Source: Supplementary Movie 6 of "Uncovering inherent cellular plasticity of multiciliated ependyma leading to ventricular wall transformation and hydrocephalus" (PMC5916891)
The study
The authors ask how stable the mature state of multiciliated ependymal cells is. These are the glial cells that line the brain ventricles. They use mouse tissue, ventricular wall explants and primary cultures grown from newborn mouse ventricular progenitors, and vary culture medium, drugs, viruses and the gene foxj1.

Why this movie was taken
It is one of a set of live recordings of mature primary ependymal cultures; another in the set shows cultures kept in differentiation (low-serum) medium. Here the cultures, from foxj1CreERt2/+; R26R-tdT mice, were placed in high-serum progenitor medium (for explants the paper gives 10% FBS plus EGF and bFGF). tdTomato, shown here in greyscale, permanently marks cells in which the foxj1-driven, tamoxifen-activated Cre has acted, so unlabelled cells are not clearly seen. Blue dots were added by the authors to follow a cell of interest. Single panel; one image per hour, 23 h in total. No clock or scale bar is visible in the first and last frames, and no scale is given.

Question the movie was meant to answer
How do individual labelled ependymal cells behave over about a day in high-serum medium?

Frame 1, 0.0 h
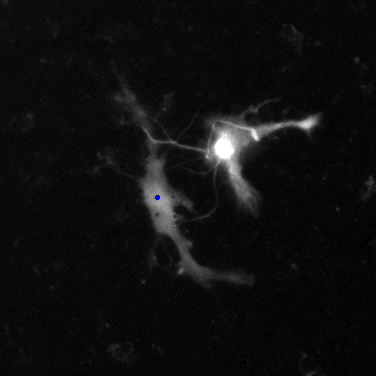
Ependymal cells normally form a cobblestone epithelium lining the brain ventricles, joined by junctions, with tufts of motile cilia that move cerebrospinal fluid. Foxj1 drives the motile-cilia programme, and mature cells are generally regarded as postmitotic. The experiment asks whether that state holds itself, or needs continuing support that serum-rich, progenitor-type medium takes away. Because Cre recombination is permanent, tdTomato records that a cell's foxj1 locus was active when tamoxifen was given. It does not show that the cell still expresses Foxj1 or bears cilia, and cilia cannot be assessed here.

Two well-labelled cells already look unlike compact epithelial cells. The tracked cell is spindle-shaped, with thick arms extending from opposite ends of its body and small round spaces that exclude tdTomato, probably vacuoles or lipid droplets. Its neighbour has a compact, intensely fluorescent body, several thick arms and fine processes that reach toward the tracked cell; where they overlap, ownership is uncertain. This elongated form suggests cytoskeletal remodelling and loosened epithelial organisation, perhaps begun before filming, but a single frame cannot show when or whether serum caused it. The dark surroundings may well hold unlabelled cells, so the pair need not be isolated.

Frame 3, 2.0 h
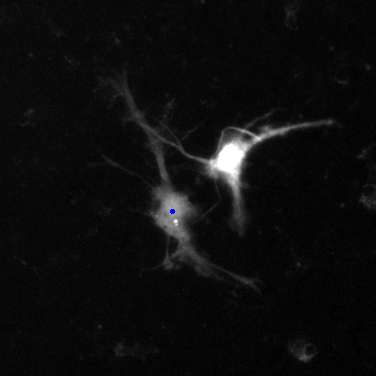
Both labelled cells are actively remodelling, so these foxj1-lineage cells are plastic on a scale of an hour. The tracked cell draws its elongated body into a compact, spiky-edged one, withdraws the lobe facing its neighbour and thins its two main arms. Its body moves toward the lower arm while the opposite arm stays extended and frays into fine branches at its tip. Dim neighbouring cells do not share this shift, so stage drift is an unlikely cause. Actomyosin contraction pulling the body between adhesive arms probably drives this.

The neighbour gathers its flat skirt into a larger bright body, lengthens one arm and swings and narrows another. Its fine process toward the tracked cell straightens but stays joined to its body, which favours the neighbour as owner.

Bright puncta appear in the tracked cell by 1 h and are more prominent by 2 h; they may be lysosomes or engulfed material. Neither cell has divided or fragmented, and partial rounding alone does not indicate mitosis.

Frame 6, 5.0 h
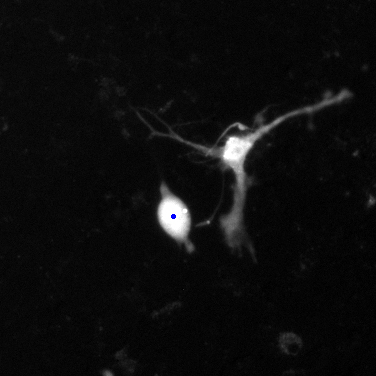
The tracked cell abruptly rounds up after hours of gradual remodelling. It keeps its long arms and spiky edge through 4 h, then within the next hour withdraws nearly everything into a smooth, almond-shaped body with two short stubs along its former long axis. A very faint thread still runs from one stub along the path of the lost arm, probably a retraction fibre left attached to the substrate. Its sharp brightening probably reflects the same tdTomato packed into a smaller, thicker cell, rather than new Foxj1 activity. Such fast rounding would suit entry into mitosis, when cells dismantle adhesions and stiffen their actomyosin cortex; the smooth, unblebbed outline fits this. Detachment remains possible, since detaching cells also leave retraction fibres (PMC10165398), as does early death; no chromosomes or division are visible yet.

The neighbour does the opposite, so the rounding is not a culture-wide response. Its body shrinks and dims as cytoplasm apparently moves into its arms; one lengthens and another spreads a broad, frayed foot, probably an actin-driven lamella. Its processes toward the tracked cell stay behind when that cell withdraws, confirming they are the neighbour's.

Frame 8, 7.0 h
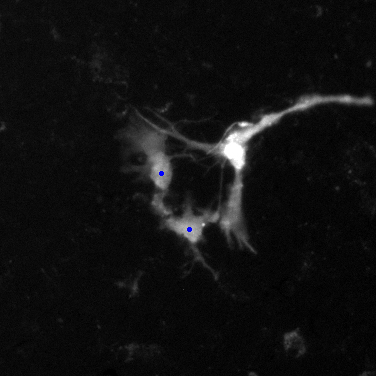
The tracked foxj1-lineage cell has divided, confirming that its rounding at 5 h was mitotic. By 6 h a narrow cleft separates two tdTomato-positive cells lying along the mother's long axis, so cleavage cut across it, as expected when the spindle aligns with cell length. Both daughters are already flattening, which probably explains their dimming along with the halved volume.

By 7 h the daughters have moved apart and become motile-looking. One spreads a broad lamella where the mother's arm once lay; the other grows branched arms, one of which meets the tip of the neighbour's fine process just beside its foot. The lumpy strand between the daughters may be a trailing tail or residual bridge, so abscission is unresolved.

S phase and G2 usually last many hours, so cell-cycle re-entry probably preceded filming. The label proves past foxj1 activity, not that the mother was multiciliated when she divided.

The neighbour stays undivided, extending one arm further while its foot splits into finger-like projections.

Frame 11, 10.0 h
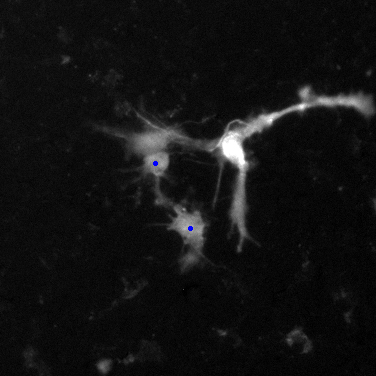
The two daughters now behave as separate, living cells, remodelling independently as interphase cells do. By 8 h a gap opens in the strand between them and its lumpy remainder stays with the upper daughter. It was therefore mainly that cell's trailing tail, and abscission is probably complete, though a very fine bridge could go unseen. The tail thins, and by 10 h it touches the sister again, apparently by renewed contact.

The upper daughter's body moves toward its lamella, mostly in the first hour, while the lamella sends out a long leading arm: actin-driven protrusion in front, probably actomyosin pulling behind. The lower daughter loses its contact with the neighbour's fine process by 9 h, then by 10 h becomes spiky with a broad new foot.

The undivided neighbour narrows its old foot, sprouts a side knob and fans out the end of its longest arm. Its remodelling continues without mitosis, so this plasticity does not by itself signal division.

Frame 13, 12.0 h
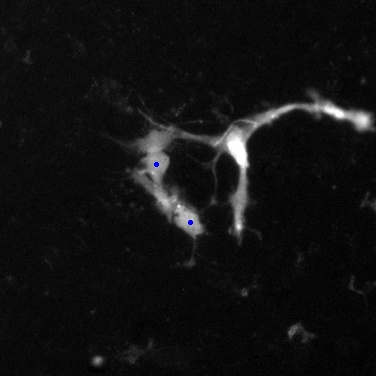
The two daughters broaden their renewed contact. Within the hour to 11 h, the lower daughter apparently polarises toward its sister, replacing its spiky outline with a broad arm that runs up alongside her, while its opposite foot starts to shrink. By 12 h the foot is only a thin thread with a small tip, so this cell's front and rear seem to have switched, probably as Rac-driven actin protrusion shifts toward the sister and contractility empties the old foot. A narrow gap beside the upper daughter's tail suggests two overlapping cells rather than fusion, although the overlap leaves ownership of the broad arm uncertain; whether adherens junctions form cannot be seen.

The upper daughter's body barely moves, while the dim sheet above it compacts where it overlaps the neighbour's arm.

The undivided neighbour's longest arm reaches the limit of the view at 11 h, so its full length is no longer known. By 12 h its broad end draws back and gathers into two bright swellings, probably packed cytoplasm. Its fine process branches and sprouts a small tip near the lower daughter, consistent with continued exploration.

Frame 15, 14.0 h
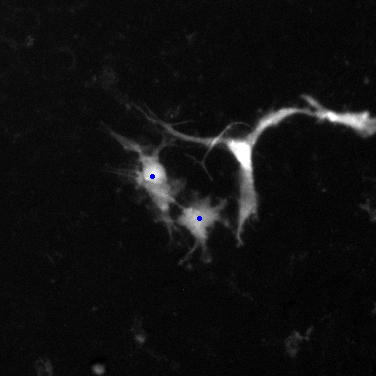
The daughters keep redirecting their protrusions, and their broad overlap gives way to a thinner link. By 13 h the lower daughter draws into a compact body and sends a ruffled lobe toward the neighbour's descending arm. By 14 h the lobe has shrunk and the cell has flattened into a star with several short arms, probably as competing actin-driven fronts replace one dominant front. Because it keeps protrusions and stays single, this brief compaction was not another mitosis.

The upper daughter's body shifts toward its sister and brightens, probably by thickening, above a frayed skirt. Much of the overlap stays with it, so the broad arm between the sisters was probably partly the upper daughter's. Its upper sheet thins into two processes as the neighbour's arm becomes distinct, which shows that the sheet belonged to this daughter.

The undivided neighbour shortens its fine exploratory process while its descending arm broadens. Its longest arm now runs out of view, and the bright swellings within it merge into one elongated mass.

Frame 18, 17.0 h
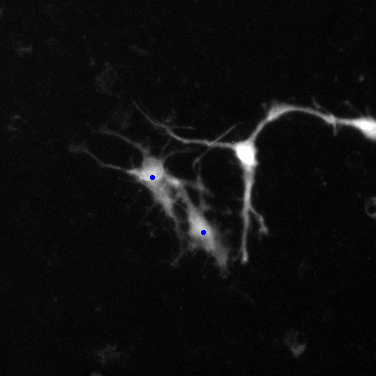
All three labelled cells exchange broad, sheet-like edges for slender processes, probably as lamellae collapse around adhesive, cytoskeleton-supported ribs. The undivided neighbour shows this best: by 15 h its descending arm opens into a fork with gaps, and by 17 h one prong is a long thin arm and the other a side branch with a small tip. Its body rounds at 16 h but keeps its arms, unlike the mother before mitosis, so contraction is likelier than division.

The upper daughter extends two long processes away from its sister while still trailing a frayed tail toward her. The lower daughter turns from star to spindle by 15 h and shifts away from her; its upper arm meets the neighbour's fine process by 16 h, then thins as a thicker strand links the sisters again. No second division is visible.

The bright mass in the neighbour's longest arm travels outward to the limit of the view, leaving a thin, unbroken neck behind it, and by 17 h looks as compact as a cell body. It could be cytoplasm of the arm itself on the move or another labelled cell overlapping it; cut off by the edge of view, it cannot be settled.

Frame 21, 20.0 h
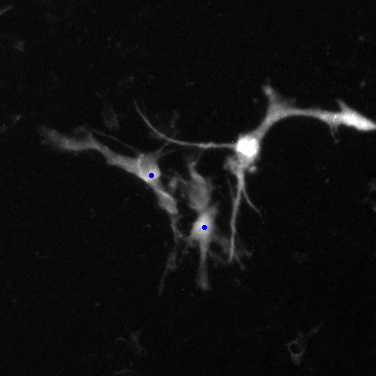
The upper daughter chooses a dominant front. One of its two slender outward processes swells into a broad, fan-tipped arm by 18 h and lengthens through 20 h, while the other remains a thread. Its body barely moves, so protrusion, probably driven by branched actin, outpaces net migration.

The lower daughter's strong link to its sister thins from 18 h, and by 20 h a gap lies between their bodies, bridged only by faint sheets and fine processes. The sisters therefore do not fully separate. The lower daughter keeps a dim sheet toward the neighbour's fine process and extends a thick arm the opposite way.

The undivided neighbour draws cytoplasm from its descending arm toward its body: the thick part of the arm retracts into a ruffled skirt, leaving thin threads, and the body, already very bright, becomes nearly circular by 20 h. Contraction is likeliest because the arms persist, but early mitotic rounding cannot be excluded. At the same time its longest arm raises a new branch near the body by 18 h, which widens into a triangular base.

The bright mass in that arm shifts back toward the body and becomes a spindle with its own side processes. It stays continuous with the arm, so a second labelled cell and displaced cytoplasm of the neighbour both remain possible.

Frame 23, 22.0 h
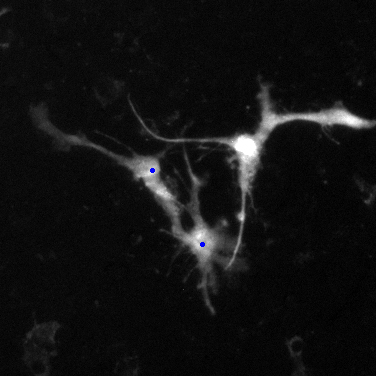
The daughters thicken their thin link into a broad one while both stay in a spreading, interphase-like state. By 21 h the lower daughter changes from spindle to star: its body shifts away from its sister, short spikes radiate around it, and a dim lamella spreads beneath or beside the neighbour's descending thread. Its upper sheet narrows into a slender process crossing the neighbour's fine process, probably as the lamella retracts around an adhesive rib. By 22 h it regains a longer outward arm.

The upper daughter's frayed tail fills into a thick arm touching its sister, probably as cytoplasm flows into it. The two signals merge there, but overlap, adhesion and fusion cannot be told apart. Its leading arm thins and its tip turns while the body stays put.

The neighbour stays rounded and bright without cleaving and refills the base of its descending arm as the side branch withdraws. The mother had already cleaved one hourly frame after she was first seen round, so contraction now looks likelier than the mitotic rounding I left open. The neighbour's longest arm thickens along the stretch between its body and the bright spindle, consistent with cytoplasm shifting back along the arm.

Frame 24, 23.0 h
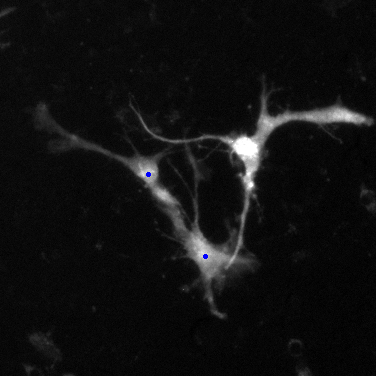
The lower daughter shifts its cytoplasm away from its sister and into the sheet beside the neighbour's descending thread. Its body broadens and moves off, the sheet thickens and raises a small curved lobe, and its upper process drains to a slender strand, probably because actin-driven spreading now dominates on that side. The sisters' link stretches and straightens but holds, suggesting adhesion or persistent overlap. The upper daughter's leading arm splits into two dim lobes, as competing fronts would.

The neighbour's skirt gathers into bright lumps while the tip of its thread stays put, consistent with contraction against an anchored end. Round for about three hours without cleaving, it is increasingly unlikely to be in mitosis. The bright spindle in its longest arm dims and blends into a thick arm whose blunt tip is now in view. This fits cytoplasm spreading back along the neighbour's own arm, though an overlapping second cell is not excluded.

The movie ends with both daughters alive and spread some 17 h after their mother's division, so at least one foxj1-lineage cell divided productively. It cannot show whether she had been multiciliated, whether her daughters lost ependymal identity, or whether serum was the cause; that needs cilia or fate markers and the low-serum comparison.

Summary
Ependymal cells normally form a ciliated, junction-bound epithelium and are generally regarded as postmitotic. Here tdTomato marks cells whose foxj1 locus was active when tamoxifen was given, whatever they express now. In high-serum medium, the tracked cell starts as an elongated spindle with long arms (0 h), remodels for about four hours, and rounds up by 5 h. By 6 h it has cleaved across its long axis, and by 7 h two tdTomato-positive daughters have spread and moved apart. Both survive to 23 h without visibly dividing again. They extend and withdraw lamellae and slender arms, probably through actin-driven protrusion and actomyosin contraction. A clear gap separates them at 8 to 9 h; from 10 h on they stay linked, broadly at 12 h, by thin sheets and processes at 19 to 20 h, and broadly again at 22 to 23 h. The upper daughter builds a long leading arm, while the lower one switches between star and spindle forms. The bright neighbour remodels throughout and rounds its body late, but keeps its arms and never divides. A bright mass in its longest arm, partly out of view from 13 to 22 h, may be moving cytoplasm or a second labelled cell.

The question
Partly answered. Over 23 h, labelled cells in high-serum medium are elongated, branched and constantly remodelling, and at least one divides into two living daughters. The 0 h, 5 h, 6 h and 7 h frames establish the division; 12, 20 and 23 h show the daughters persisting and changing shape. The neighbour shows that not every labelled cell divides within a day. So past foxj1 activity does not exclude division. The movie cannot show that the mother was multiciliated, that ependymal identity was lost, or that serum was the cause: cilia are not visible, the cells were already elongated at the start, and few cells are in view. Companion recordings from the same paper help with the last point. In low serum, labelled cells stay compact for 60 h with no division apparent; in high serum, initially compact cells grow long arms within about 8 to 16 h. That supports an effect of the medium, but from one field each.

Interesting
First, cleavage cuts across the mother's long axis, and one daughter spreads where her arm had lain, along the path of a faint thread left when she rounded. In other cultured cells, retraction fibres help orient the spindle and guide daughters back into the mother's footprint (PMC7614879), so adhesion memory may act here. The geometry is clear, but from one division; micropatterned substrates with labelled spindles and retained adhesions would test it.

Second, the sisters separate only briefly after division, then stay linked for the remaining 13 h while the link thins and thickens. This could reflect selective adhesion retained from the epithelium, or simply chance between close, motile cells. I am unsure, because overlap and adhesion look alike here. N-cadherin imaging, adhesion blocking, and comparing contact times of sisters and non-sisters would help.

Third, the undivided neighbour keeps a slender process toward the upper daughter's side from 0 to 23 h while its other arms reshape. A stable microtubule or intermediate-filament core could support it, perhaps reflecting a radial-glia-like or astrocyte-like state. Its persistence is fairly clear, its meaning speculative. Staining for GFAP, vimentin, acetylated tubulin and Foxj1 after filming, plus brief nocodazole treatment, would test this.

